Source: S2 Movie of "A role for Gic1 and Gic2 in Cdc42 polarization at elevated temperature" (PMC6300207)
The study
The authors use live imaging, blots and genetics in haploid Saccharomyces cerevisiae to ask what Gic1 and Gic2, proteins that bind active Cdc42, do in cell polarity.

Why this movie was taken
It compares wild-type cells (top row, three panels, "WT") with cells lacking both genes (two lower rows, six panels, "gic1 gic2"). Green: GFP-Cdc42, the polarity marker, expressed alongside untagged Cdc42. Red: Whi5-tdTomato, a cell cycle marker; its amount in the nucleus tells whether a cell has passed "start", the G1 commitment point. Cells were arrested in G1 with mating pheromone at 24°C, washed free of it and filmed at 37°C. Spinning-disk confocal, maximum projections of 17 planes. The clock runs 00:00 to 01:19; the caption calls it min:s, but 80 frames at the stated 1 min interval imply h:min (79 min). Scale bar 5 µm.

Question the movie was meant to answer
How are Cdc42 and Whi5 distributed over time in each cell at 37°C, and do cells with and without Gic1 and Gic2 differ?

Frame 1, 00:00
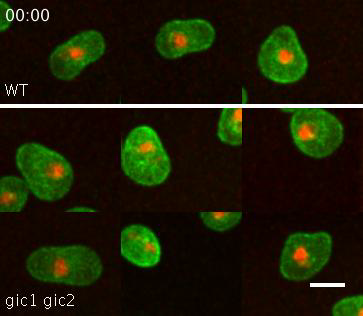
These yeast cells are held in G1, before start, and have not yet chosen a bud site. Whi5 represses the SBF-driven G1/S genes while it sits in the nucleus. G1 cyclin-CDK normally phosphorylates it, Whi5 leaves, and the rising CDK activity also promotes polarization. Cdc42 is then loaded with GTP by Cdc24 and gathers through feedback into one cortical patch, where its effectors direct actin, septins and secretion to build the bud. Gic1 and Gic2 bind active Cdc42; the experiment asks whether cells without them can still form that patch at 37°C, and Whi5 tells whether a cell that fails has actually passed start.

At this moment Whi5-tdTomato is concentrated in a nuclear spot in the wild-type and mutant cells alike, though more weakly in the small and the elongated mutant cells, so both genotypes begin at a similar cell cycle stage. GFP-Cdc42 lines the whole plasma membrane and also fills the interior, probably partly on internal membranes, with no convincing cap in any cell. Several cells of both genotypes are pear-shaped or elongated, presumably the remnant of growth toward a mating projection during pheromone arrest. With pheromone gone, that old polarity seems to have dispersed, so any later patch should mark a new site.

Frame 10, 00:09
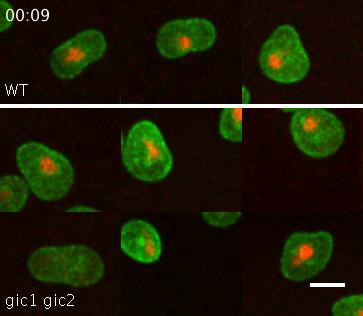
One cell lacking Gic1 and Gic2 has now passed start, so losing both proteins does not prevent this cell from committing to the cycle at 37°C. In the elongated mutant cell, nuclear Whi5 fades from about 00:03, is barely visible by 00:06 and is gone by 00:08. A decline over a few minutes fits G1 cyclin-CDK phosphorylating Whi5 and driving its export, with Cln1/2 feedback probably sharpening the switch. Bleaching is unlikely, because Whi5 stays nuclear in all three wild-type cells and the other featured mutants. These cells remain before start, so release from the arrest is not synchronous.

The committed mutant has not polarized: its GFP-Cdc42 still lines the cortex thinly, without a cap. It is too early to call this a defect, since Cdc42 clustering needs CDK activity to rise and may simply lag. The bright GFP-Cdc42 inside the small mutant cell lies away from the cortex, probably on internal membranes, and is not a bud site.

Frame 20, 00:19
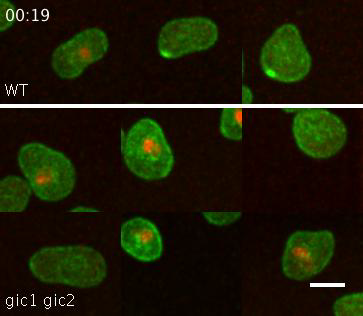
Two wild-type cells have now passed start and quickly chosen a bud site. In the middle one, nuclear Whi5 fades by 00:12 and is gone by 00:14, when GFP-Cdc42 is just brightening at one end of the cell; a clear cap follows by 00:16. In the pear-shaped one, Whi5 is almost gone at 00:14, and a single cap appears by 00:17 on the broad base, away from the narrow end, supporting a new site over the old mating projection. This speed fits positive feedback, with Cdc42-GTP probably recruiting more Cdc24 through Bem1. The third wild-type cell is still before start, though its Whi5 is weakening.

The elongated mutant, without nuclear Whi5 since 00:08, still has no cap 11 minutes later, well beyond the wild-type lag. That suggests polarization fails or is delayed downstream of start, although its dim GFP-Cdc42 could hide a weak cluster. A second mutant, the round cell, loses nuclear Whi5 by 00:16 and is also uncapped, but only recently committed.

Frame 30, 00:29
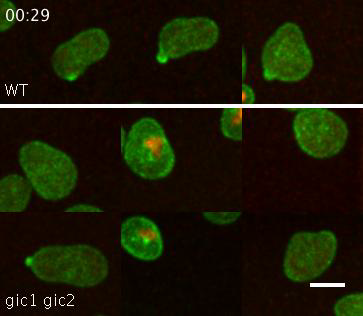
The wild-type cells turn polarity into growth: by 00:29 the two earlier caps have become small buds enriched in GFP-Cdc42, probably because actin cables now bring secretory vesicles to each patch. The third wild-type cell switches sites before settling. While its last nuclear Whi5 fades, a weak GFP-Cdc42 patch comes and goes at one end from 00:20 to 00:24; at 00:25, about two minutes after Whi5 is gone, a far brighter cap appears at the opposite end and the first patch fades. Competition between Cdc42 clusters for shared polarity proteins, known from other yeast work (PMC4728132), could explain the switch.

The elongated mutant also polarizes. A small GFP-Cdc42 spot appears at one pole by 00:21, about 13 minutes after Whi5 left, and has a tiny bud by 00:29. This settles my earlier question: its polarization was delayed, not blocked, so Gic1 and Gic2 are not strictly required, and other effectors or Bem1-based feedback probably suffice.

The other committed mutants lag. The round one has gone about 13 minutes uncapped. The angular one lost nuclear Whi5 by about 00:22 and the broad pear-shaped one by 00:26; neither shows a stable cap, though the latter is recent. Two mutants remain before start.

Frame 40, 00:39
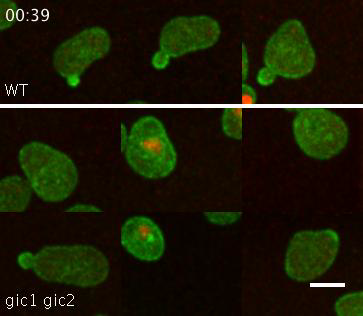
All three wild-type cells are now building buds, and the third turns its cap into a small, bright bud between about 00:34 and 00:39. In the two older buds, GFP-Cdc42 spreads from a concentrated patch to line most of the bud surface as the bud rounds up. Secretion is probably inserting membrane over a wider area, diluting Cdc42.

The elongated mutant's bud grows to about the same size as the older wild-type buds. Once this cell had polarized, bud growth did not visibly need Gic1 and Gic2, which places its problem at establishing the site.

The other committed mutants remain unbudded. The round cell has no cap about 23 minutes after losing nuclear Whi5, and the broad pear-shaped one none after about 13. In the angular cell a weak GFP-Cdc42 signal alternates between one corner and the opposite end from about 00:32 to 00:38, and at 00:39 the corner becomes clearly brighter. This looks like two weak clusters, neither yet stable, as if feedback were too weak to let one win quickly. Two mutants still retain nuclear Whi5, so their lack of a cap does not yet indicate a polarity defect.

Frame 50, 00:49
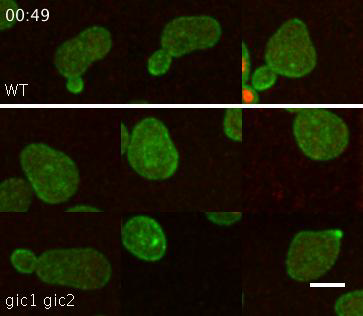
The last two mutant cells pass start, so all six featured cells lacking Gic1 and Gic2 have now committed to the cycle. In the pear-shaped cell nuclear Whi5 fades from about 00:42 and is gone by 00:47, and in the small cell it goes at about the same time. A neighbour of the wild-type cells keeps bright nuclear Whi5 under the same imaging, which argues against bleaching. Neither cell has a cap, but both are only minutes past start.

The angular mutant finally polarizes. Its corner signal no longer switches ends, brightens by 00:41 into a strong GFP-Cdc42 spot and begins to protrude by 00:49. The site was thus fixed 17 to 19 minutes after Whi5 left, against one or two minutes in the wild-type cells. Feedback can therefore still make a single site, but slowly, perhaps because Gic1 and Gic2 normally stabilize Cdc42-GTP on the membrane, as proposed from other work (PMC7328677).

The round and broad pear-shaped mutants remain uncapped about 33 and 23 minutes after start. Meanwhile the wild-type buds and the elongated mutant's bud enlarge, with Cdc42 spread around their surfaces.

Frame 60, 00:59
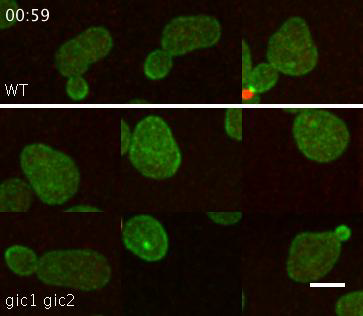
Establishing a site still limits the mutants: only two of the six have budded, against all three wild-type cells. The angular mutant turns its GFP-Cdc42 spot into a small round bud, with Cdc42 spreading around the bud surface, so growth again follows readily once polarity is stable. The elongated mutant's bud is now about 4.6 µm across, larger than any wild-type bud here (about 3.3 to 4.2 µm), though it grows from a larger cell.

The round and broad pear-shaped mutants remain uncapped about 43 and 33 minutes after start, and the later pear-shaped cell about 12. The small mutant holds one bright GFP-Cdc42 spot that wanders through its interior, probably an internal compartment; its cortex has no cap.

In the pear-shaped wild-type cell, a GFP-Cdc42 focus brightens from 00:55 at the far pole of the bud, where the bud touches its neighbours. The bud itself may be concentrating Cdc42 at its growing tip. Alternatively a neighbour may be polarizing, since one cropped neighbour loses its visible nuclear Whi5 by about 00:59, while the other keeps it.

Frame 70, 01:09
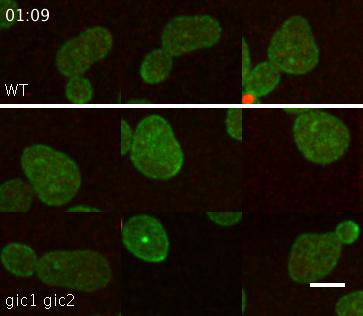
A third mutant, the small cell, now polarizes. GFP-Cdc42 gathers at one end of its cortex at about 01:03, roughly 16 minutes after nuclear Whi5 left, and stays at that spot through 01:09, mostly at more than twice the typical cortical level. Its bright interior spot persists separately, which favours an internal compartment. The delay resembles those of the two mutants that budded, and far exceeds the wild-type lag of one or two minutes.

The other three remain without a convincing cap, about 53 (round), 43 (broad pear-shaped) and 22 minutes (later pear-shaped) past start. The later pear-shaped cell does show a weak, broad GFP-Cdc42 enrichment on one shoulder from about 01:03, dimmer than the wild-type caps when they formed and without protrusion, so clustering may begin there but fail to sharpen. In the round cell a faint, irregular focus stays inside the outline.

Growth remains robust once a site exists: the angular mutant's bud widens from about 2.4 to 3.4 µm, with Cdc42 brightest on its outer edge. The focus beside the pear-shaped wild-type bud fades after about 01:06. The middle wild-type bud, free of neighbours, also concentrates Cdc42 briefly at its far pole at 01:00 to 01:01, so the earlier focus may have been a bud tip too.

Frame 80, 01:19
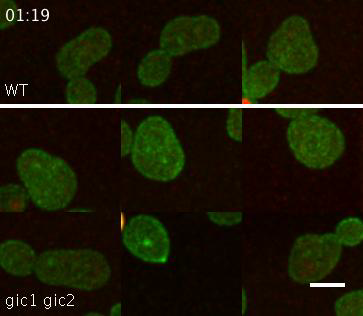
The small mutant keeps the cortical cap it made at about 01:03, and by 01:19 its surface comes to a point there. The tip is probably an incipient bud, though no neck or rounded bud has formed after 16 minutes; the other polarized cells of both genotypes protruded within about 10 minutes of capping. So in this cell outgrowth, as well as choosing the site, seems slow. Its interior spot remains apart from the tip.

The round, broad pear-shaped and later pear-shaped mutants still lack a cap about 63, 53 and 32 minutes after start. The round cell's internal focus disperses without reaching the cortex. In the later pear-shaped cell the weak enrichment on one shoulder lingers until about 01:16 and then fades without protruding, as expected of a cluster that never became stable. Without Gic1 and Gic2, committed cells thus polarize late or not at all within this movie.

The angular mutant's bud reaches about 4 µm as Cdc42 evens out around it, and the elongated mutant's, at about 5.3 µm, is the largest bud in view. Whi5 has not returned to the nucleus in any featured cell, so none shows mitotic exit.

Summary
Before start, nuclear Whi5 represses the G1/S genes. G1 cyclin-CDK normally drives Whi5 out, and the rising CDK activity promotes gathering of Cdc42 into one patch that directs bud growth. At 00:00 both genotypes hold nuclear Whi5, with GFP-Cdc42 spread around the cortex.

The wild-type cells lose nuclear Whi5 by 00:14, 00:15 and 00:23. Each forms a stable cap one or two minutes later (00:15, 00:17 and 00:25) and then a bud, where Cdc42 spreads around the surface as the bud rounds up. The third first shows a weak patch at its other end, which gives way to the final cap.

All six cells lacking Gic1 and Gic2 also pass start, between about 00:08 and 00:47, but they polarize late or not at all. The elongated mutant concentrates Cdc42 after about 13 minutes, the angular one after 17 to 19 and the small one after about 16, at 01:03; by 01:19 the small one has only a pointed tip, probably an incipient bud. The other three remain uncapped at 01:19, though one holds a weak cortical enrichment that fades. The two buds that formed clearly grow well, so Gic1 and Gic2 appear to matter mainly for establishing the site.

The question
The movie answers clearly for these cells, but only partly for the genotypes, because it shows three selected wild-type and six selected mutant cells. Whi5 leaves the nucleus in all nine, so unbudded mutants are not simply stuck before start. All wild-type cells cluster Cdc42 promptly and are budded by 00:39. The round mutant, without nuclear Whi5 by 00:16, has no cap at 00:39, 00:59 or 01:19. Two mutants have budded by 00:59 and a third has a cap from 01:03, so Gic1 and Gic2 promote polarization without being strictly required. A companion movie with Bem1 as the marker looks similar: three of its six mutants form a lasting focus after start. Dim GFP-Cdc42 could hide weak clusters. Without a 24°C comparison, the movie cannot show temperature dependence.

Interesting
1. The mutants that polarize do so at an end or corner; the angular cell's corner already exists at 00:00, and its weak signal alternates between that corner and the opposite end before the corner wins at 00:39. Without Gic1 and Gic2, clusters may stay weak and mobile, and old polarity remnants or curvature may help one settle. Confidence is low: wild-type cells also use ends, and one also switches. Mapping sites against marked mating projections, or in round cells isolated without pheromone, would test this.

2. Mutants without a cap keep enlarging after start, while budded cells put growth into the bud: the later pear-shaped mutant widens from about 7.6 µm at 00:45 to 8.6 µm at 01:15, and the round one from about 7.7 to 8.1 µm between 00:16 and 01:15, whereas the middle wild-type cell's body stays near 40 µm² in outline from 00:20. Secretion may continue around the whole cortex when Cdc42 does not focus. Confidence is moderate, since the cells may also shift or flatten. Volume measurements with labelled exocyst and actin cables would test it.

3. A cropped neighbour of the broad pear-shaped mutant has nuclear Whi5 at 00:00, none from about 00:11 and a weak spot again at 01:18 to 01:19. It might have exited mitosis, or reset Whi5 without budding. Confidence is low because most of the cell is out of view. Longer, wider movies with a spindle or nuclear marker would separate these.

